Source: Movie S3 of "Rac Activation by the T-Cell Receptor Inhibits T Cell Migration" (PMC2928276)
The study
The authors use cultured human T cells, activated with phytohemagglutinin and IL-2, to ask how a period of T-cell receptor (CD3) stimulation affects cell shape, the cytoskeleton and movement once the stimulus has been removed.

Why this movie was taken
It is the control condition. T cells were kept for 45 min in wells coated with non-specific mouse IgG, collected, and plated on a surface coated with ICAM-1, a ligand for the T-cell integrin LFA-1. A companion movie shows cells pre-treated with anti-CD3 antibody instead. This is a single panel of greyscale transmitted light, apparently phase contrast, with no fluorescent marker; grey levels do not report any particular molecule. The caption gives 1 frame every 3 s for 135 s; the file has 41 frames, which would cover about 2 min at that interval, so the exact span is unsure. No clock, labels or scale bar are visible in the frames seen.

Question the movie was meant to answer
What shape does a control T cell have on ICAM-1, how does its outline change over time, and does its position change?

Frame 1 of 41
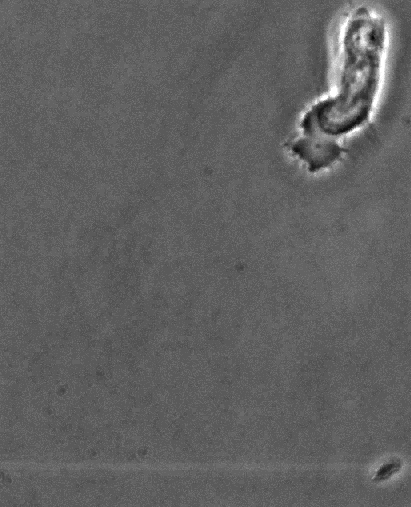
The subject is an activated human T cell gripping ICAM-1 through its integrin LFA-1. In motile T cells generally, Rac- and Arp2/3-driven actin polymerization pushes out a thin front, LFA-1 couples that actin to the surface, and RhoA-driven myosin II contraction squeezes the cell body forward and detaches the rear, or uropod, where the microtubule-organizing centre and many organelles sit behind the nucleus. This cell met only non-specific IgG, so it shows how the machinery behaves on ICAM-1 without prior CD3 stimulation. The test is whether it keeps a polarized shape, remodels its outline and travels.

The cell is already strongly polarized: it is long and bent rather than round. At one end it spreads a thin, low-contrast sheet with a jagged, spiky margin, probably an actin-rich lamellipodium with short filopodia. Behind it lies a thicker body, bounded by a bright phase halo; the smooth curved structure at the bend may be the nucleus pressing forward. The opposite end is narrow, blunt and granular, consistent with an organelle-filled uropod. I would therefore guess that it is heading toward the spiky sheet, into open substrate, but one frame cannot show movement, or fully exclude a second cell overlapping it. The small, separate dark body far away could be debris or a cell fragment.

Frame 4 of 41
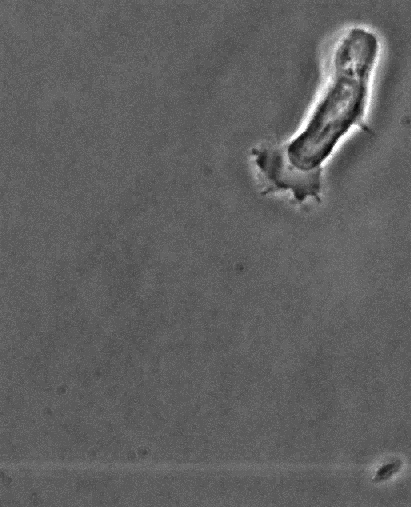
The T cell is crawling, and in the direction I guessed: in roughly 9 s the spiky sheet advances, the thick body follows into it and the rear is drawn up behind, while the small separate body stays put, so this is not stage drift. Because all parts advance together, a single cell looks more likely.

The lamellipodium is remodelled in every frame. It rounds up, then fans out sideways with spikes and notches, consistent with local bursts of actin polymerization and retraction as LFA-1 contacts form and release. The body's smooth front end gains ground faster than the tail, so the sharp bend opens into a straighter rod. Myosin II contraction is probably pushing the body forward, with the nucleus perhaps inside that rod.

A narrowing now separates the rod from the rear lobe, perhaps a contractile waist ahead of the uropod. A thin spike at the outer bend holds nearly the same place while the cell slides past, suggesting a tether to the ICAM-1 surface.

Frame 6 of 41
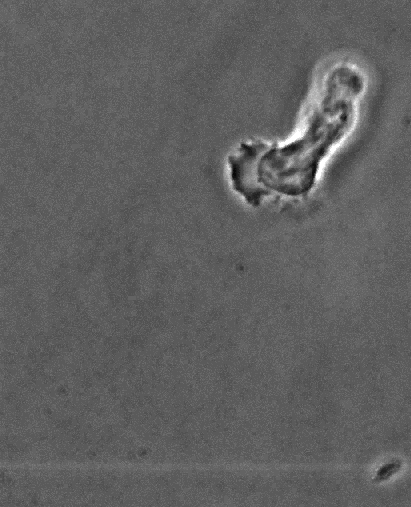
The T cell is turning while it crawls, apparently by choosing between two competing parts of its front. Over about 6 s the single fan of lamellipodium divides into two dark-rimmed arcs. The arc to one side then stays broad and jagged and gains ground, while the one straight ahead fades to a faint fringe. Actin assembly and LFA-1 grip probably persisted on the winning side and weakened on the other, though the fading arc could also have thinned or lifted out of focus.

The body follows that choice. Its front swells into a broad bulb leaning toward the surviving sheet, while the part behind narrows, so contents are probably being squeezed forward, perhaps with the nucleus among them. The straight rod was therefore brief, and the cell is bent again.

The rear advances at least as far as the front, shortening the cell slightly, consistent with myosin-driven retraction. The side spike fades from view, so the suspected tether probably released or was resorbed.

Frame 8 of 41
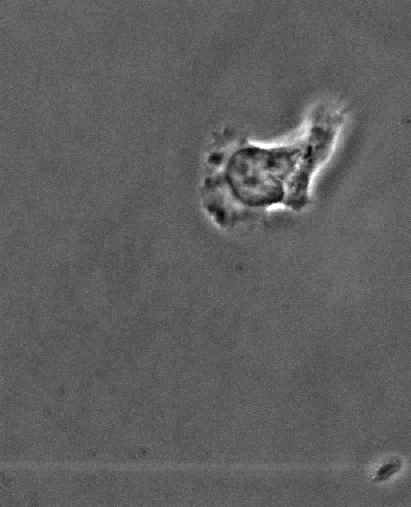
The T cell has committed to the turn: its body moves into the front that won, and the rear is hauled in after it. The thick body gains slightly more ground than the sheet's edge, and the rear tip is drawn in strongly, so the cell becomes shorter and broader. This suggests myosin II contraction is outpacing protrusion for now.

The lamellipodium widens sideways, and its continuous dark rim breaks into separate patches behind a faint outer margin. Probably a thin sheet is spreading while local actin ruffles thicken parts of it; phase contrast cannot tell ruffles from adhesion sites.

A rounded, smooth-edged compartment now stands clear of granular cytoplasm behind it, strengthening the guess that the nucleus leads and organelles trail. At the outer bend, a pointed corner stays nearly in place as this compartment pulls away, perhaps held by remaining LFA-1 contacts. The rear tip turns faint and ragged, through thinning or lifting out of focus.

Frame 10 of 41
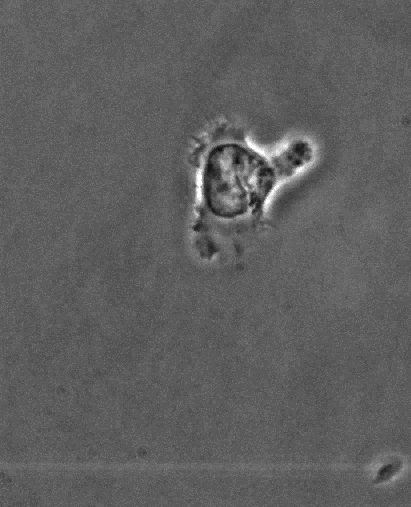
The T cell gathers into a compact shape with a broad front and a short tail, as its body catches up with its leading edge. Over about 6 s the body gains more ground than the middle of the lamellipodium, until a bright phase halo lies directly against its front. The thin sheet there has probably been overrun or withdrawn. Protrusion survives on the two flanks: one spiky, the other lengthening sideways into a lobe. Actin assembly therefore seems to have shifted to competing sides, leaving the next direction unsettled.

The rear makes the larger move. Its ragged tip is drawn in steadily and becomes a rounded, granule-filled knob behind a narrow neck, a classic uropod shape and consistent with myosin II contraction. The pointed corner is pulled in too, so any adhesion there has probably yielded; fine strands nearby may be retraction fibres.

The large smooth-edged compartment is now pressed against the cell's front margin, with granules crowded behind it. In a companion movie of a control cell labelled with EB3-GFP, a similar compartment is dim for EB3 and the brightest point, probably the microtubule-organizing centre, lies behind it. That strengthens the reading of this compartment as the nucleus.

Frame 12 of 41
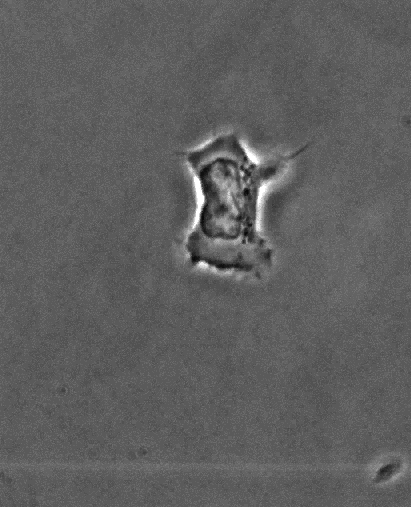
The T cell settles the competition by repolarizing sideways: the two flanking sheets now form opposing fronts, and the one that had lengthened into a lobe is winning. Over about 6 s its scattered patches fill into a broad lamellipodium, then a dense band forms just inside its margin, probably an actin ruffle or a thickened, folded edge. The opposite sheet loses its spikes, draws back and pulls into smooth, concave sides between pointed corners, as expected where myosin II tension meets remaining LFA-1 attachments. The old front between them becomes a concave side with little further advance.

The uropod knob empties into the body, leaving a thin strand ending near its former position, probably a retraction fibre. Its granules may have joined those lined up beside the nucleus, whose outline is now distinct from both sheets and granules. The nucleus turns with the cell: within about two frames its path swings by roughly 75 degrees toward the winning front. It lengthens and narrows slightly at mid-length on the way, probably under pulling and squeezing.

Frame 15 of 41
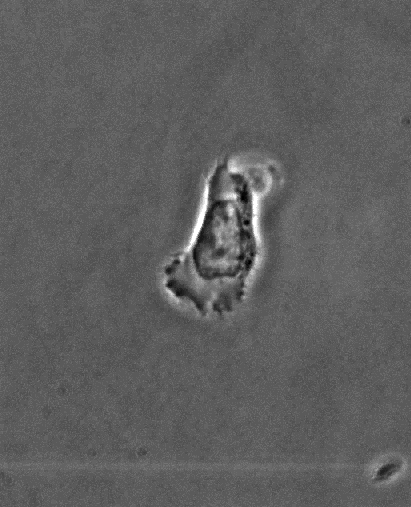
The T cell has completed its sideways repolarization and is crawling along the new axis, with one clear front and one tail. Over about 9 s the lamellipodium and nucleus advance by similar distances while the rear lags, so the cell lengthens slightly. The dense band at the front breaks up within one frame into shifting patches. That speed suits a transient actin ruffle better than a stable structure. The sheet then fans out, mostly to one side, so the heading may bend again.

The losing sheet collapses into a narrow tail. The nucleus loses its waist and becomes a wedge, broad in front and narrow behind, probably squeezed by myosin II contraction at the rear. Granules stay alongside it, with a dark cluster now behind it, where a new uropod may be forming.

The old tail strand holds, then abruptly shortens, probably as its LFA-1 attachments give way. A rounded, pale bulge with a ring-like outline replaces it: perhaps a bleb, or recoiled tail membrane lifted out of focus.

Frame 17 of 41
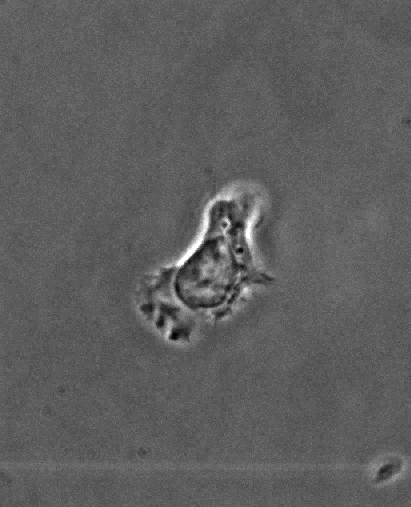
The T cell bends its new course toward the side where the lamellipodium had fanned out. Over about 6 s that side gains ground and breaks into several dark, shifting patches, probably short-lived actin ruffles, while the other half of the front shrinks to ragged tufts close to the nucleus. One part of the front again outcompetes its neighbour.

The nucleus follows the winning sheet, changing from a flat-ended wedge to a teardrop with a rounded leading face, so the squeeze on its front half has probably eased. The rear advances at least as far as the front, consistent with continued myosin II contraction. The pale bulge travels with the tail and loses its ring, so it is still attached. The tail is now a blunt, granule-containing lobe, supporting a re-formed uropod.

A small projection appears on the losing flank and sharpens into a spike. Its tip reaches slightly outward, suggesting a minor new protrusion, though its base could be held by LFA-1 as the body moves past.

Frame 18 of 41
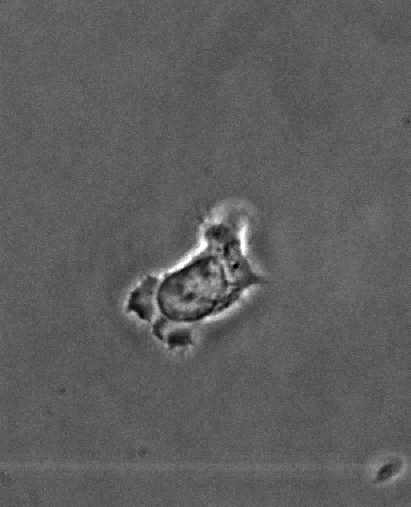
The T cell's front splits again, this time into two separate lobes, while the body drives up behind them. Within about 3 s, the scattered patches gather into a larger, angular lobe on one side and a smaller, dark, spiky one on the other. A notch between them reaches almost to the nucleus, so actin assembly or LFA-1 grip has probably failed there.

The nucleus advances about as far as the sheet's leading edge, or slightly more, and changes from a teardrop to an oval pointing toward the larger lobe. The tail keeps pace, carrying its granules and pale bulge, consistent with continued myosin II contraction.

The losing flank loses its tufts and becomes smooth, with a phase halo directly against the thick body. Its spike widens at the base into a concave-sided corner, while its tip draws in less than the body moves. I therefore now favour an LFA-1-held tether over a new protrusion.

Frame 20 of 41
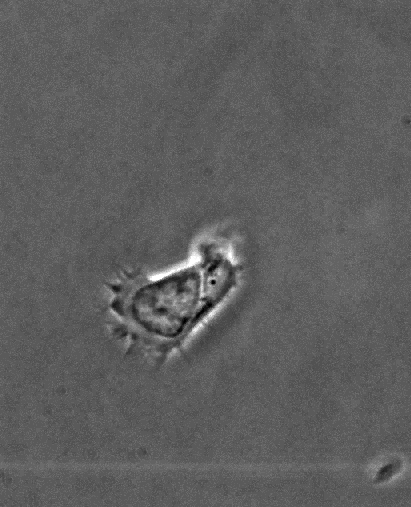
The T cell heals the split in its front and pulls its rear into a compact body. Over about 6 s, both dense lobes thin out, the smaller one first, and a faint fringe of spikes and dark tufts spreads around the front of the nucleus, across the former notch. Protrusion failure there was therefore brief. Broadly distributed actin assembly, with filopodia-like spikes and small ruffles, has probably replaced the two local bursts, leaving no clearly dominant front.

The nucleus advances slightly more than the front margin, narrowing the sheet ahead of it, while its rear face flattens against a rounded compartment of granules. This compartment keeps pace, consistent with continued myosin II contraction and organelles trailing the nucleus.

The spike and its concave corner are largely drawn in within about 3 s, as expected if an LFA-1-held tether released. The tail lobe shortens into the rear compartment; the pale bulge stays attached but becomes ragged, perhaps slack or folded membrane.

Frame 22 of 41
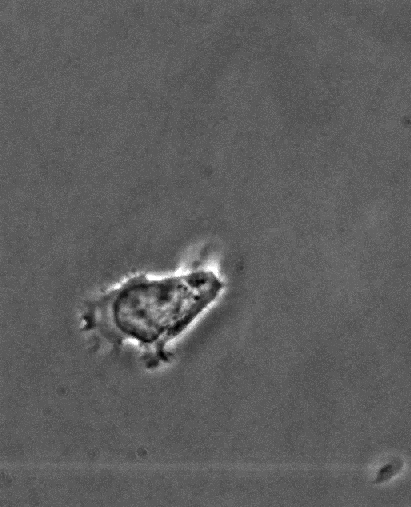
The T cell breaks its brief, evenly spread front into separate protrusions again, and crawls on along its existing course. Over about 6 s the fringe on one flank shortens to stubs and then smooths into a bright-haloed edge. Straight ahead, a thin sheet tipped by a dense patch gains the most ground. On the other flank, the faint spikes first condense into dark patches close to the body, and then a stalked, branched lobe pushes outward. Actin assembly has probably refocused at these two sites, so the side lobe could become a rival front.

The nucleus advances almost as far as the sheet, and the rear follows slightly less, tapering to a point. The sharp boundary behind the nucleus disappears as granules crowd against it, suggesting that myosin II contraction is squeezing the rear compartment. The rear tip comes away cleanly: the small speck now bare beside it was on the substrate before the cell arrived, so it is debris the cell crawled over. The pale bulge fades but stays attached.

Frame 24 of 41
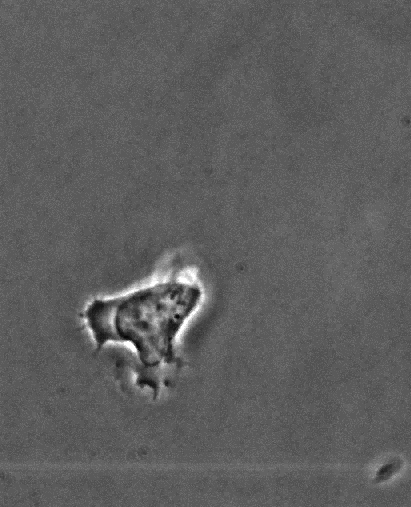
The T cell is repolarizing again: the side lobe I called a potential rival is becoming the new front while the old one stalls. Over about 6 s, its stalked, branched protrusion first fills into a dense patch, then fans into a broader, thinner sheet with spikes, as expected if Arp2/3-driven actin assembly and LFA-1 grip are strengthening there.

The old sheet gains almost no ground. It loses its frayed fringe and thickens into a dark, haloed block with concave sides and pointed corners, much as the earlier losing front did, suggesting myosin II tension against remaining adhesions.

The nucleus also stops advancing toward the old front. The smooth outline ascribed to it points toward the new lobe, then extends a rounded knob into its base, probably nucleus or surrounding cytoplasm squeezed that way. The rear keeps contracting forward, carrying its granules and the pale bulge, which brightens and rounds up.

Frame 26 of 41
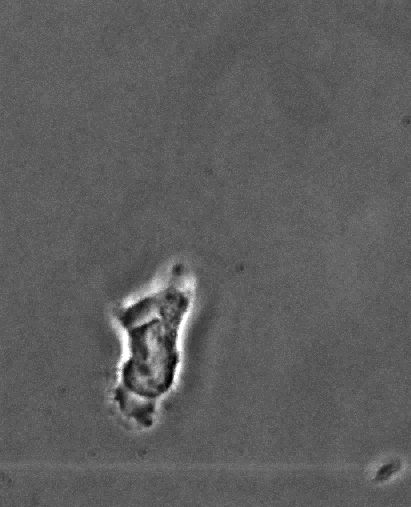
The T cell completes its second sideways repolarization: the side lobe is now its only front, and the body pours into it while the old front collapses. Over about 6 s the old sheet shrinks from a block to a pointed wedge, then to a short dark bar at the rear flank. Myosin II contraction has probably overcome its remaining LFA-1 attachments.

The knob seen earlier was the leading part of a larger transfer. It swells into a broad, rounded bulb while material behind passes through a waist that widens, leaving an elongated outline with a flat rear face. This fits a deformable nucleus squeezing into the new front, though the outline may include surrounding cytoplasm.

The lamellipodium advances about as far as this bulb, first condensing into a dark-rimmed lobe, then dividing into patches with a faint outer fringe, consistent with rapid actin turnover. The granules and pale bulge advance much less, so the cell lengthens and its organelles again trail, as in a re-forming uropod.

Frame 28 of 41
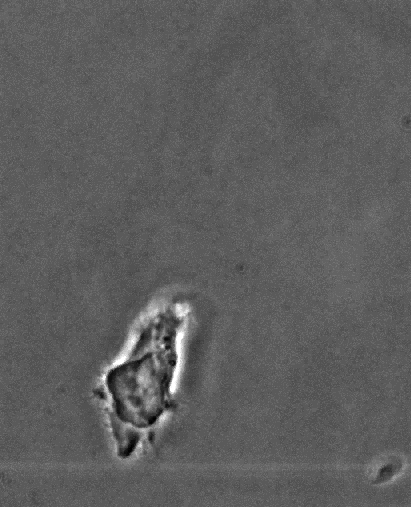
The T cell now glides steadily along its new axis with one front and one tail, so the second repolarization has held. Over about 6 s the lamellipodium, nucleus and tail tip advance by similar distances, suggesting that protrusion and myosin II-driven retraction are in balance again after the tail's earlier lag.

The last of the old front disappears as a corner: its dark bar is drawn into the rear flank, whose outline straightens. The tail becomes a narrow, tapering, granule-filled uropod, with the pale bulge still at its tip.

The presumed nucleus loses its waist, passing through a teardrop to a broader, angular shape with an oblique rear face. It has probably finished squeezing forward and is relaxing sideways.

The lamellipodium first frays into a spiky fan, then narrows to a dark tongue angled toward one flank, with a smaller lobe beside it. Tufts now flank the nucleus on both sides; they could be new actin-driven protrusions, or sheet edge held by LFA-1 as the body passes.

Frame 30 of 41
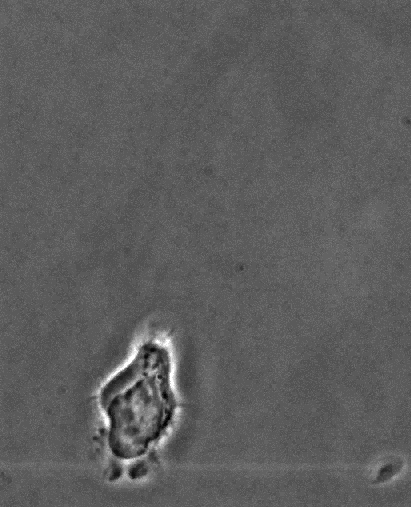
The T cell keeps its heading but shortens, because over about 6 s its rear gains more ground than its front. The tail tip and granules close up behind the presumed nucleus, consistent with myosin II contraction outpacing protrusion, and the tapering uropod becomes a stubby lobe. The pale bulge travels with it, faint and frayed.

A smooth shoulder of cytoplasm swells along the nucleus's oblique rear face, probably contents pushed forward from the contracting tail. The nucleus changes from angular to a longer oval with a rounded leading face and slightly pinched flanks, so it may be squeezed forward again.

The lamellipodium's dark tongue broadens into a block within one frame, then gives way to two small patches side by side, close to the nucleus: another split front, with neither side clearly winning. The tufts beside the nucleus thin to fine spikes that nearly hold their places as the body passes. I therefore now favour LFA-1-held edge, becoming retraction fibres, over new protrusions at those two points. Further forward on one flank, however, separate small dark patches appear beside the nucleus, so a new thin protrusion is probably starting there.

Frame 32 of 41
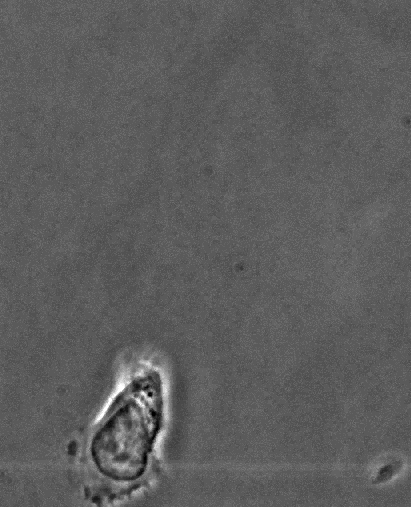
The T cell heals its split front and spreads it into a broad arc. Over about 6 s the two patches give way to a scalloped row of small dark patches inside a faint margin, probably a thin sheet with many short-lived ruffles rather than two dominant actin bursts. The heading tilts toward one flank, where the small patches beside the nucleus expand outward within about 3 s into a faint sheet carrying a larger dark patch. That patch then holds its place as the body advances, suggesting LFA-1 grip.

The presumed nucleus loses its pinch, becoming a smooth teardrop with a broad leading face and a tapered rear. The cytoplasmic shoulder behind it thins to a sliver, its contents probably squeezed forward or redistributed. The tail advances slightly more than the nucleus, compacting the body, as expected from continued myosin II contraction. Both lateral spikes vanish, probably released or resorbed; the pale bulge broadens but stays attached.

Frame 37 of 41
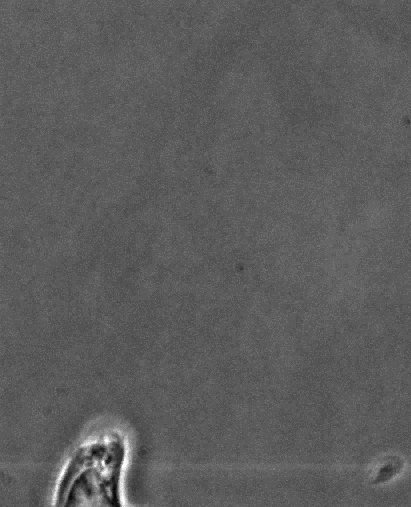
The T cell keeps crawling, and over about 15 s its leading half leaves the field, so the front's behaviour can no longer be judged. The flank protrusion does not become a lasting rival front: it first fills into a smooth lobe beside the nucleus, then loses its rounded shape and develops a pointed corner with a concave rear side. That corner nearly holds its place while the body moves on, consistent with LFA-1 attachment under myosin II tension, and is then drawn in.

The rear advances slowly while the corner forms and holds, then roughly twice as fast as it is withdrawn. Release of adhesion probably let stored contraction haul the rear in, though stronger contraction alone could do the same.

The tail first stretches into a narrow uropod with granules along one side of the nucleus, then shortens into a blunt dome with granules gathered behind the nucleus. The pale bulge remains attached. The speck uncovered beside the flank was on the substrate before the cell reached it, so the rear leaves no visible membrane behind here.

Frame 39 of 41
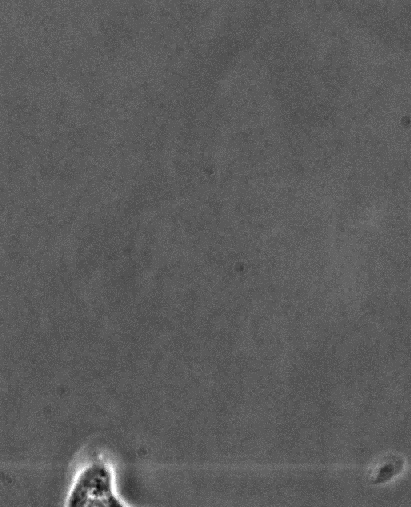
The T cell keeps hauling its rear toward its now unseen front, so it is still travelling as it leaves the field. Over about 6 s the tail is drawn in by similar steps in each frame, while the small separate body and the specks of debris stay put. This looks like steady withdrawal, probably driven by myosin II contraction with LFA-1 attachments at the rear releasing as it moves.

The blunt dome tapers into a cone. Granules remain packed in it, and the arched boundary I ascribe to the nucleus moves ahead by a similar distance, so the nucleus-first, organelles-behind order persists. One flank flares outward into a concave side while the opposite flank draws inward. An LFA-1-held edge under tension could produce this, as with earlier corners, but so could a new side protrusion whose tip lies out of view.

The pale bulge stays attached but fades and at first keeps up, then its faint margin lags slightly, consistent with slack membrane being towed.

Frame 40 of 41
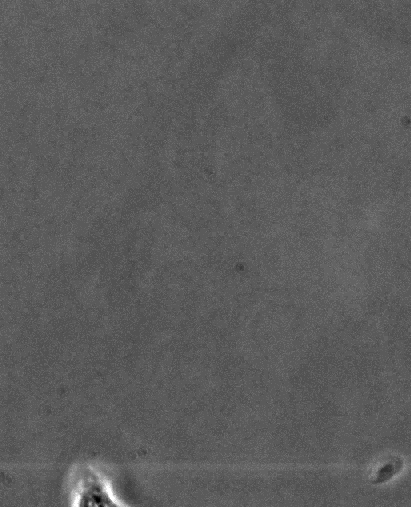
The T cell goes on hauling in its rear at much the same pace. The outer margin of the tail moves about as far in this one frame step as in each of the steps just before it. The dense, granule-filled cone inside moves somewhat further, so about half of what was still visible of it leaves the field. Continued myosin II contraction with LFA-1 contacts releasing at the tail would explain this. The slightly larger step of the cone could be a small local release, or simply contents drawn forward inside the tail; with the front out of view the two cannot be separated.

Granules still fill what remains of the uropod, behind a nuclear boundary that has left view. The concave flank persists, so that side is probably still under tension. The pale bulge no longer stands out separately and now forms a broad cap at the tail. The small speck just uncovered behind it lay on the substrate before the cell arrived, so it is debris.

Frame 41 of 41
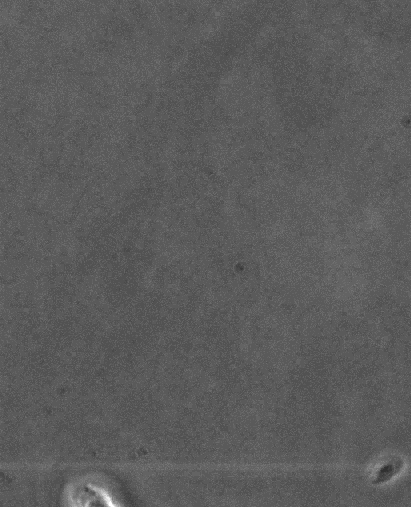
The T cell is still hauling in its rear as the movie ends: in one frame step, about a third of the tail that was still in view leaves the field, while the small separate body and the specks of debris stay put. The dense cone is almost out of view, leaving a blunt, rounded cap with a few granules inside. Myosin II contraction and release of LFA-1 contacts probably continue at much the same pace. The concave flank can no longer be followed, since most of that side has moved out of view. The pale cap is still wrapped around the tail, but a phase halo could account for part of it.

Over the whole movie, this control cell stayed polarized, remodelled its outline within seconds, switched to a sideways front twice with a bend in between, and crawled out of the field. Its machinery therefore supports sustained migration on ICAM-1 without anti-CD3 pre-treatment, although this is only one cell.

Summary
An activated T cell crawls by pushing out a thin, probably actin-rich front, gripping ICAM-1 through LFA-1 and pulling its rear in, probably with myosin II. At 3 s per frame (the caption's 135 s would make these times slightly longer), the cell begins bent and elongated, with a spiky lamellipodium at one end and a granular tail at the other. By about 15 s the front has split, and one side wins. At 27-33 s the tail is drawn in while protrusion shifts to opposing flanks, and the path of the nucleus swings by roughly 75 degrees. By 42 s one flank leads and the other becomes the tail. Between about 45 and 57 s the path bends back by about 60 degrees. A second sideways switch, to a lateral lobe, runs from about 63 to 75 s. The cell then glides, with its front splitting and healing, until its leading half has left the field by 108 s. The rear keeps following at a fairly even pace to 120 s. A large, smooth compartment, very probably the nucleus, leads most of the granules.

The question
The movie answers clearly for this one cell. Its shape is polarized: long and bent at first (frame 1), later compact or teardrop-like (frame 22), with a thin ruffled front and a granular rear. Its outline changes within seconds: sheets fan, split and collapse, and flanks pull into concave sides (frames 6, 12, 18, 24-26). Its position changes too: between frames 1 and 30 it travels about two starting body lengths, or roughly one nuclear length every 15 s, then mostly leaves the field by frame 41, while a separate dark body and specks of debris stay put. In the companion movie, one CD3-pre-treated cell also changes its outline, with several protrusions around a rounder nucleus, but the nucleus ends only about a quarter of its own diameter from its start in nearly 3 min. That contrast fits a loss of travel after CD3 stimulation, but it is one cell each, and without a scale bar there is no absolute speed.

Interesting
1. The fronts compete, and the path turns sharply when a new one wins: the nucleus changes heading within a few frames. Losing sheets become tails or corners (frames 12-15, 24-26), suggesting a shared, limited supply of Rac activity or actin, or suppression through membrane tension. In neutrophil-like cells with two fronts, stretching goes with weakening of both until one retracts (PMC10150694). The switching is clear here; its cause is a guess. Image a Rac sensor with F-actin, and locally photoactivate Rac in the losing sheet.

2. The nucleus deforms toward the winning front, with a waist in frame 12 and a knob in frames 24-26. It could be squeezed from behind or help select the route. I am fairly sure of its identity: in a companion EB3-GFP control cell the matching compartment is dim, and the brightest point, probably the microtubule-organizing centre, lies behind it. The knob may include cytoplasm. Combine a DNA dye with mild myosin II inhibition or altered lamin A.

3. A pale bulge stays on the rear from about frame 15 through the later turns. It may be slack membrane or a uropod lifted off the surface; migrating mouse T cells on ICAM-1 carry an upward-pointing uropod above the trailing edge, with myosin IIa enriched there (PMC4136924). Its persistence is fairly sure, its nature unknown. Use a membrane dye, uropod marker and z-stacks.

